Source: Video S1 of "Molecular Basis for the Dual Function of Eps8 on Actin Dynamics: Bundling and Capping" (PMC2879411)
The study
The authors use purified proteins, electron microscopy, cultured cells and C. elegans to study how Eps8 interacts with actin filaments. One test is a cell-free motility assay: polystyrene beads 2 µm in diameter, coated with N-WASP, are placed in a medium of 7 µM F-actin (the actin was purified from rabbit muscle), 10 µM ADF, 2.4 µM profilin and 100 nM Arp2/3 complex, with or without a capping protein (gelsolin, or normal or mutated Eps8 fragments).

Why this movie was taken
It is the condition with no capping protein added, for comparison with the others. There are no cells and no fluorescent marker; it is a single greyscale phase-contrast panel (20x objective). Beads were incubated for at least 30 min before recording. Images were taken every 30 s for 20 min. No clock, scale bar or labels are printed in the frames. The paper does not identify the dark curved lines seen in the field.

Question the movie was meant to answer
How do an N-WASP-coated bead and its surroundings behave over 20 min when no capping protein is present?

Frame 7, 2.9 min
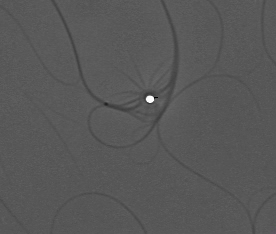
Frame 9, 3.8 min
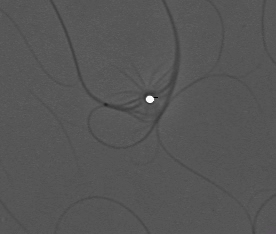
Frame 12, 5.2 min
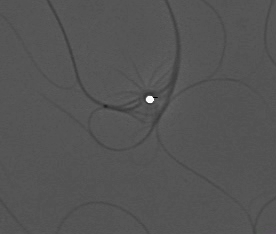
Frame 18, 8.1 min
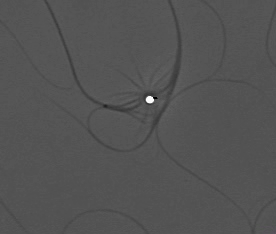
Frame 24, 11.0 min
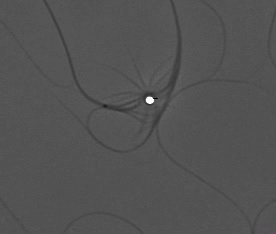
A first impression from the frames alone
Very slow bead creep away from a one-sided actin cap whose outer edge stays fixed. Seen: the rim on the fan side thickens into a dense cap. Its outer edge stays nearly still while the bead ends nearly half a diameter from where it began, and no tail forms. In the second half the knot moves less than the bead, and the bead is not carried along by the 19.5 min lurch, so towing by cables is a weak explanation. Known: insertion of new actin at a nucleating surface pushes bead and older network apart. Inference: without a capper the bead may still be pushing, but extremely slowly, so the uncapped state could be a strongly slowed propulsion and not a complete failure. Stage drift and a changing phase halo remain possible.

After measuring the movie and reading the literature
Much of bead's slow creep is field drift
In one bead without a capping protein, a dense actin cap thickens on one side, but about half or more of the bead's apparent movement away from it is drift of the whole field, leaving a shift of only 1 to 1.5 pixels whose cause this movie cannot show.

An N-WASP bead without a capping protein sits in a web of actin cables and grows no comet tail. The first reader proposed that it is still propelled, very slowly, away from a one-sided actin cap. The tests that would settle this (labelled actin, a polymerization block, many beads) cannot be run here, and the repeat test went against it: 0 of 2 capping-deficient movies with usable fiducials agree.

The cap is real in this one bead. Between frames 7 and 43 the upper rim darkens from 0.69 to 0.53 of background and its depth grows from 3.7 to 5.4 px, mostly after frame 20; the opposite side changes little. The bead moves 3.6 px down in the frame, about half its white core.

Two faint dots that last through the movie drift down as well. Depending on window, dot and method, 45-70% of the bead's motion is field drift. The remainder is about 1.0-1.5 px, with bootstrap intervals excluding zero for both dots. Relative to the dots, the cap's outer edge stays fixed within about half a pixel. The description therefore survives at less than half its claimed size.

Limits of that residual: there are only two dots, disagreeing by 0.3-0.6 px; dot A shifts 0.7 px sideways at the late lurch; its offset from the bead first fell by 0.9 px; and the horizontal axis, meant as a null, shows 0.45-0.72 px. Taken as real, that makes the creep point down-right, roughly opposite the darkest part of the cap, which fits pushing.

Cables remain possible. The frame-42 lurch moves the knot 4 px and leaves the bead, so towing by that cable is weak, but the knot's corrected shift beforehand (about 0.8 px) is close to the bead's. In the double-mutant movie the bead creeps 1.26 px against 42 dots, toward its dark rim, which moves with it and does not grow; in the Δcap movie it shifts only about 0.16 px against 120 dots. The gelsolin bead, by contrast, is displaced 179 px.

The source paper shows this bead in Figure 7, cap visible at 20 min, and says only that capping-deficient conditions do not support motility. Figure S7 shows slowed, not abolished, vesicle propulsion in cells. Published work already reports capper-dependent speed of N-WASP beads and looped bundles at low capper.

Judgement: seen, a thickening cap and a small residual shift in one bead; untested, whether actin insertion, cable forces or both cause it.

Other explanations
1. Very slow pushing by new actin between bead and cap, about 30%. For: separation of bead and outer edge grows regardless of drift; timing and direction match the cap; the lurch does not carry the bead. Against: n = 1, 0 of 2 repeats, S6 creeps the other way, no marker of where actin enters.
2. Cable pulling or relaxation alone, about 20%. For: S6; strands become visible below the S1 bead; corrected knot shift (~0.8 px) is close to the bead's (~1.0 px). Against: a 4 px lurch of the knot leaves the bead in place, so coupling to that cable is weak.
3. Field drift alone, under 5%. It explains 45-70% of raw motion, but the y residual intervals exclude zero for both dots. Caveat: only two dots, one shifting 0.7 px sideways at the lurch.
4. Changing phase halo, focus or saturation as sole cause, about 5%. The bead is saturated with an adjacent black patch, and a denser cap changes edges. Against: both bead edges move in parallel and the core keeps its size.

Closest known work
Nearest opened paper: PMC3281059 (passages). Same: N-WASP WCA particles in purified actin; low capping protein gives long and looped bundles on stationary and moving nanofibers; nanofibers at 0.14 µm/min, 4.5 µm beads at 0.48 µm/min. Differs: capper present in those assays, nanofibers or larger beads, no measured creep of a stalled bead beside a thickening cap in what I read.
PMC4506460 (opened, passages; review): N-WASP-coated beads propel faster with a minimal amount of capping protein. Same: capper dependence of bead speed. Differs: no such bead tracked in what I read.
PMC2738636 (opened, passages): new network at the bead displaces older shell outward until it breaks. Same: the mechanism invoked. Differs: ActA beads that go on to move.
PMC2879411 (source, opened): no motility without capping; not quantified for beads.
PMC8429771 (abstract only): capping protein promotes Arp2/3 nucleation.
Left as new: only a drift-corrected 1.0-1.5 px shift of one uncapped bead beside a thickening cap.

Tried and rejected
Candidates C, D and E rejected as fiducials (not persistent, or only dot A again); persistence search found no further clean dots off the cables. A first loose tracker in S5, S6 and S8 gave too much scatter and was replaced by a stricter one. S8 dropped: no accepted dots, and its debris particle moved about 1.4 px. Core shrinkage rejected. Knot rejected as a fixed reference. The horizontal axis as a null failed to be zero and is reported as a limit.

